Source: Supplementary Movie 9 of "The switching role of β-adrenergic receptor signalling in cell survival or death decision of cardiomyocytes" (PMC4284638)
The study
The authors combine a mathematical model with experiments on cultured ventricular muscle cells isolated from adult male Sprague–Dawley rats, to ask how different strengths of β-adrenergic stimulation with isoproterenol affect the cells.

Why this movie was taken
The study uses H2O2 or ionomycin as a damaging challenge and scores the cells by their appearance in live imaging. This movie is a close-up example for the H2O2 challenge (100 µM in the methods); the caption mentions no isoproterenol. The images are greyscale and no fluorescent marker is mentioned; they look like transmitted light. Single panel, with no printed clock, label or scale bar. Cells were plated on laminin and imaged at 37 °C on an automated microscope (IN Cell Analyzer 1000). The interval for this movie is not given: the methods say every 10 min for 5 h, while captions of related movies say every 5 min for 5 h.

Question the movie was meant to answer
What happens, if anything, to the shape and internal structure of a cardiomyocyte over time in H2O2?

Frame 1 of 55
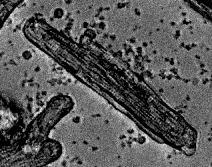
The central cell is an adult rat ventricular myocyte, still a long, relaxed rod that has not gone into contracture. It keeps this shape because its myofibrils run end to end, anchored through the cytoskeleton to the sarcolemma and, in this culture, to laminin. In the transmitted-light contrast, lengthwise striping marks the myofibrils and probably the rows of mitochondria packed between them. Fine cross-striations are also resolved along much of the rod, at a spacing that would fit about 75 sarcomeres end to end; at 1.8 µm each the cell would be about 135 µm long, though there is no scale bar. A pale patch interrupting the striping toward one end is probably a nucleus. The outline is continuous and the ends are blunt, as expected where intercalated discs once joined it to neighbours. A thin clear margin along one flank may be sarcolemma or a flattened cell edge lifted off the contractile core, and the round bodies on the opposite flank could be small blebs or adherent debris. A branched neighbour with stubby ends lies nearby, beside an out-of-focus, bright-cored mass that is probably a cell already contracted.

In a healthy myocyte, mitochondrial ATP lets myosin detach from actin and powers the pumps that keep diastolic calcium low. H2O2 is known to impair both by oxidising mitochondria, calcium-handling proteins and membrane lipids. The experiment asks whether this cell can hold its length and internal order under that load. H2O2 is probably already present: the companion wide-field movie of this same field is labelled H2O2, and its clock reads zero at this point. The cell shows no gross structural failure yet.

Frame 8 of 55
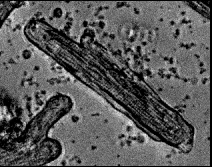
The myocyte is holding its structure and probably can still contract and relax: it remains a long rod with a continuous outline and intact lengthwise and cross-striations, but it is caught slightly shortened in two snapshots. Partway through the interval and again in this last frame both ends draw in, by about 1.5% and 2% of cell length, while mid-cell stays put and the sarcomere spacing tightens by a similar fraction. The first shortening relaxed within two frames. Such reversible steps fit a weak spontaneous contraction, probably from a brief calcium release, rather than contracture. The clear flank margin and the round bodies opposite persist without steady growth, which argues against progressive blebbing. The branched neighbour's stubby arms keep their shape.

Seven intervals are about 70 min by the 10-min steps of the clock on the companion wide-field movie of this same field; that movie's caption says 5 min, which would halve every time given here. With H2O2 probably present throughout, the cell still appears to have enough ATP and calcium control to release its crossbridges. In other cardiomyocyte work, oxidants can damage mitochondria and calcium handling well before contracture appears, so an intact shape here does not rule out hidden injury.

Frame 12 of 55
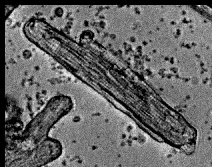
The myocyte is still resisting contracture: it keeps its rod shape, lengthwise myofibrils and cross-striations about 1 h 50 min into the recording by the companion movie's clock. The slight shortening seen in the last note was fully reversed by the next frame, with both ends and the sarcomere spacing back at their starting values, and the cell has stayed at full length since. Relaxation therefore still works, which argues that enough ATP remains to release crossbridges and lower calcium.

The one local change is at the far tip, where a clear, rounded cap becomes more sharply set off from the striped core. It is probably a small pocket of sarcolemma and cytoplasm without myofibrils, either a bleb where membrane has come loose from the cytoskeleton or an end damaged during isolation. A focus change could sharpen its border, and likewise that of the round body on the flank, which looks crisper but not clearly larger. Neither shows that the membrane is failing. Any oxidant injury remains hidden.

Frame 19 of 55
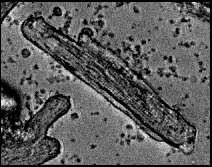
The central myocyte is still resisting contracture about 3 h in by the companion movie's clock, while a neighbour starts to fail. Its length is unchanged, and lengthwise myofibrils and cross-striations persist along most of the rod, so crossbridges are apparently still detaching. Toward the capped end, the lengthwise order is weaker and gives way to a more granular texture, possibly from swollen mitochondria or local myofibril disorder, though a focus shift could contribute. The flank body now looks like a dome continuous with the sarcolemma, favouring a bleb over debris.

The clearest change is in the striped cell at the far corner, which in the last frame turns coarse and granular and loses its straight margin. The companion wide-field movie, which shows the whole cell, catches it partly shortened with one end crumpled. This fits the onset of hypercontracture, in which calcium overload or ATP loss locks myofilaments together. The dark-edged body beside the branched cell is probably not a new failure: it was already a bright-cored, out-of-focus mass at the start, and it has only become rounder, presumably a contracted cell pulling up off the dish. Failure is thus staggered, as if each cell crosses its own threshold.

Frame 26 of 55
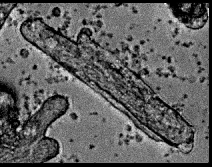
The far-corner neighbour has gone into hypercontracture, while the central myocyte keeps its length but is losing internal order. By the first frame after the last note, the neighbour is a dense, rounded body with a clear bleb at its edge, and it stays that way. Its collapse from a partly shortened cell within one interval fits crossbridges pulling together suddenly under calcium overload or falling ATP, with membrane then bulging off the crumpled core.

The central cell's disorder is gradual and not uniform along the rod. Striping near both ends loosens over the first two frames of the interval, especially in the half toward the capped end, while mid-cell keeps its lengthwise order. The sarcomere cross-striations weaken from the same time and by the last frame are about half as distinct as at the start of the movie, when a mottled, granular texture covers much of the rod. Mitochondria may be swelling or fragmenting between the myofibrils, or sarcomeres may be losing register. Nearby debris and the outline stay sharp, so focus alone is unlikely. With no shortening and the cap and flank bleb stable, sustained crossbridge locking has apparently not begun. The branched neighbour's upper arm has drawn back very slightly since the start, so failure remains staggered between cells.

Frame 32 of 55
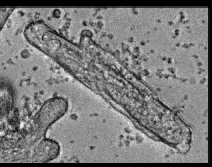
The central myocyte is probably beginning to shorten, about 5 h 10 min in by the companion movie's clock. It holds its length through most of the interval, then in the last two frames both ends draw inward, by about 4% in total against debris that stays put. At the capped end, the granular core seems to sit back from the outline inside a clear rim, as if myofilaments were pulling away from the sarcolemma. Slow calcium rise or falling ATP could do this. The cross-striations faded further before the ends moved and are no longer measurable, so sarcomere register was lost, or became invisible, ahead of shortening. Some lengthwise lines remain among the mottling. Of the ring-like profiles near the opposite end, the larger lies where a pale patch has been visible since the first frame, so it is more likely a nucleus or other standing structure gaining contrast than a new vacuole; the focus and contrast also change in the last frame.

The hypercontracted far-corner neighbour disappears between two consecutive frames, probably because its rounded body lost its laminin attachments and floated off. The branched neighbour's arms keep a smooth outline.

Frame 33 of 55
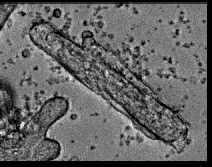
The myocyte is now clearly shortening, which confirms the start suspected in the last note. In one frame interval it loses roughly another 4% of its length against stationary debris, about 8% in all. Both ends move inward while mid-cell barely shifts, and the ring on the flank stays put as its attachment is drawn out into a narrow neck. The ring-like profiles near the uncapped end move with it, so they lie inside the cell; the larger, at the site of the long-standing pale patch, is probably a nucleus, the other perhaps a vacuole or swollen organelle. This graded movement suggests sarcomeres shortening along much of the rod, with the ends sliding over laminin or losing their grip. Rising calcium or falling ATP could both drive it, and the images cannot separate them. Unlike the small early contractions, it has now built up over consecutive frames without relaxing.

At the capped end, the clear rim shrinks from a rounded pocket to a creased point, as if slack membrane were being dragged behind the retreating core rather than inflated as a bleb. The darker outline may partly reflect focus. The cell is still a rod, so this is partial contracture rather than collapse. The branched neighbour's arms keep a smooth outline.

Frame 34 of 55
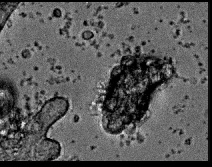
The myocyte has gone into hypercontracture: within one frame interval, after two or three frames of slow shortening, the rod collapses to just under half its original length as a thick, bent, dense mass. It also swings nearly at right angles to its old axis, so its ends have lost their grip on laminin, although it stays in the field. The lengthwise striping is gone, and rounded lobes along the margin are probably sarcolemma bulging off a crumpled myofibrillar core. By the companion movie's clock this is 5 h 30 min.

The jump from slow to sudden suggests a threshold was crossed. Probably mitochondria failed, perhaps through permeability-transition pore opening, and calcium pumping failed with them. In isolated cardiac myocytes under light-triggered oxidative stress, mitochondrial depolarisation came minutes before hypercontracture (PMC3798380). In permeabilised myocytes, pore opening under calcium overload provoked hypercontracture when ATP was present but not when it was low (PMC12325465). Which combination acts here, and whether the membrane has ruptured, cannot be seen.

The flank body stays behind as a ring, so it was either adherent debris or a bleb that has pinched off, not firmly part of the cell. The branched neighbour's arms keep a smooth outline.

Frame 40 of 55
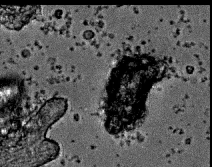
The central myocyte stays locked in hypercontracture, with no sign of relaxing over about an hour by the companion movie's clock. Most of the collapse was over by the last note: since then its length and footprint have stayed within about 5%, so the core is not shrinking further in outline. It darkens instead, as the lobes along its margin merge into a denser rim, and the fringe of fine processes on one flank dwindles. These could be membrane tags or retraction fibres being pulled in or shed. Lack of re-extension fits crossbridges that cannot detach, or myofibrils too disrupted to spring back. The denser rim probably reflects a cell rounding up into a thicker body, perhaps with further myofibrillar crumpling. It has not swollen or dispersed, but membrane rupture still cannot be judged.

At the field edge, a neighbour with a smooth, straight margin through the preceding frame becomes a ragged, granular mass in the last one. The companion wide-field view shows the whole cell drawn into a ball, so this is another abrupt hypercontracture, reinforcing the staggered, cell-by-cell threshold. The branched neighbour's upper arm is drawing back slowly but keeps its smooth outline.

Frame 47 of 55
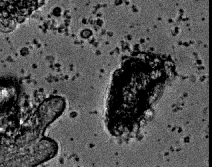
The myocyte remains in hypercontracture, but its outline, steady until now, begins to bulge modestly outward. The core first becomes denser still, then from about the middle of the interval the hollow of the bend fills with a pale, translucent flap, and a small bright bleb appears beside it. Both persist and become clearer by the last frame, about 7 h 40 min in by the companion movie's clock, while the end next to the flap spreads slightly outward. These are probably sarcolemma and cytoplasm lifting off the contracted myofibrils, pushed out by residual tension or by water entering as ion pumps fail, although a thin cell edge unfolding could look similar. The broader shape is not relaxation: no rod form or striping returns. The more open, granular interior in the last frame may be partly focus, and rupture still cannot be judged.

At the field edge, the neighbour that became ragged in the last note puts out a rounded, clear bleb within one frame and keeps it, supporting hypercontracture there too. The branched neighbour's upper arm has slowly drawn back, by a distance equal to about 3% of the central cell's original length since the start, so this cell too is probably changing, though its outline stays smooth.

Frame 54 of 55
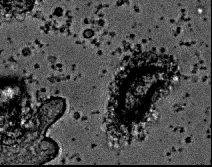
The contracted myocyte has probably lost its membrane barrier, passing from hypercontracture into necrotic breakdown about 7 h 50 min in by the companion movie's clock. Within one interval its smooth, refractile edge becomes a ragged granular fringe, and the pale flap in the bend is lost. The fringe spreads slightly, mainly at the end near the bleb, over the next few frames, then barely changes. Debris and the branched neighbour's margin stay equally sharp, so focus alone is unlikely. This abrupt switch after bulging strengthens the water-entry reading: the sarcolemma probably ruptured, letting cytoplasm escape and leaving mitochondria and myofibril fragments around a dense contracted core. Without a permeability dye, rupture remains inferred.

Two rounded pale bodies now stand out inside the core. They may be nuclei, since adult rat ventricular myocytes are usually binucleate, though vacuoles are possible.

The ragged edge neighbour loses its large clear bleb late in the interval, by collapse or detachment, leaving smaller ones. A large, out-of-focus body drifts past in a single frame, probably detached cells floating in the medium. The branched neighbour's arms keep a smooth outline, but the upper one continues to draw back.

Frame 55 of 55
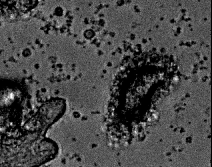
The central myocyte shows no further visible change in this last interval, 9 h in by the companion movie's clock. Its dense core, granular fringe and pale inner bodies stay in place, as expected of a spent remnant: with the membrane barrier probably gone, there is little pressure left to drive blebbing, and the core shows no relaxation. The fringe stays put, so its fragments are probably still tethered to the core or stuck to laminin.

The only local change is beside the branched neighbour, where the dense rounded body's margin spreads slightly and the granular material between it and the nearer arm rearranges, exposing more of that arm's edge. The contracted body may be shifting or breaking down, but one frame cannot establish a trend. The arms' smooth outline suggests an intact boundary there without proving viability; across the movie the upper arm's tip has drawn back by a distance equal to 4-5% of the central cell's original length, so the branched cell has been slowly shortening or rounding. At the field edge, the ragged neighbour shifts a little and its remaining small blebs become less distinct, possibly through focus.

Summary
A relaxed ventricular myocyte keeps its rod shape while ATP lets crossbridges detach and powers pumps that keep diastolic calcium low; known oxidant injury undermines both. Times use the clock on the companion wide-field movie of this same field, which steps 10 min per frame; its caption says 5 min, which would halve them. The central cell began with resolved sarcomere striations and in the first 70 min was twice caught about 1.5-2% shorter (frames 5 and 8), with matching sarcomere shortening, then relaxed fully. From about 3 h 20 min (frames 20-21) its cross-striations weakened and the texture became mottled, more in the half toward the capped end, and by about 4 h 50 min (frame 30) the striations were gone, probably through mitochondrial swelling or myofibrillar disorder. Both ends drew in by about 8% from 5 h (frames 31-33), then at 5 h 30 min (frame 34) the cell collapsed within one interval to just under half its length, bent and dense. It never re-extended, so the contractile core was locked or wrecked. Membrane bulged outward around 7 h 20 min (frame 45), and at 7 h 50 min (frame 48) the smooth edge became a granular fringe, probably through sarcolemmal rupture. Little changed afterwards. Neighbours collapsed at different times. The branched cell kept smooth margins but slowly drew back its upper arm, and in the companion movie it collapses soon after this one ends (between 9 h 40 min and 10 h).

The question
The movie clearly answers the descriptive question for this one cell: the rod loses sarcomeric order, shortens slightly, suddenly hypercontracts, then blebs and breaks down. Frames 1 and 19 show the intact rod, 33 the mottled, slightly shortened cell, 34 the collapse, 40 the persistent contracture and 55 the granular remnant. It answers the causal question only partly. The companion movie of this field is labelled H2O2 from clock zero, and in the paper's untreated movie most rods survive about 11 h, though a few collapse there too. Attribution to H2O2 is therefore reasonable for the population, not proven for this cell. Mitochondrial failure, calcium overload, ATP loss and membrane rupture remain inferences, because transmitted light reports none of them directly. Focus changes weaken single-frame readings of texture, but nearby debris stayed sharp while the striations faded.

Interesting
First, sarcomere striations began to fade roughly 1.5 h before sustained shortening, while the cell kept its length, so organelle or myofibrillar damage may forecast collapse. I am fairly sure of the order but unsure of the structure. Imaging TMRM with a sarcomere label, under focus control, would test whether mitochondria fail first.

Second, slow shortening over two or three frames gave way to collapse within one interval. This suggests a threshold, perhaps permeability-transition opening or regenerative calcium release. In the paper's ionomycin close-up, by contrast, the rod shortens gradually over many frames and leaves trailing membrane, so calcium entry alone need not give a sudden collapse; that is one cell. Seconds-scale imaging of calcium and ATP, with cyclosporin A, ryanodine-receptor block or a myosin inhibitor such as blebbistatin, could separate triggers from the contractile response.

Third, nearby cells failed hours apart, and the one that outlasted this movie still collapsed later. Antioxidant capacity, prior isolation injury or attachment could set each threshold, but the sample is small. Tracking many cells with a redox sensor, calcium reporter and propidium iodide, alongside untreated controls, would test this.

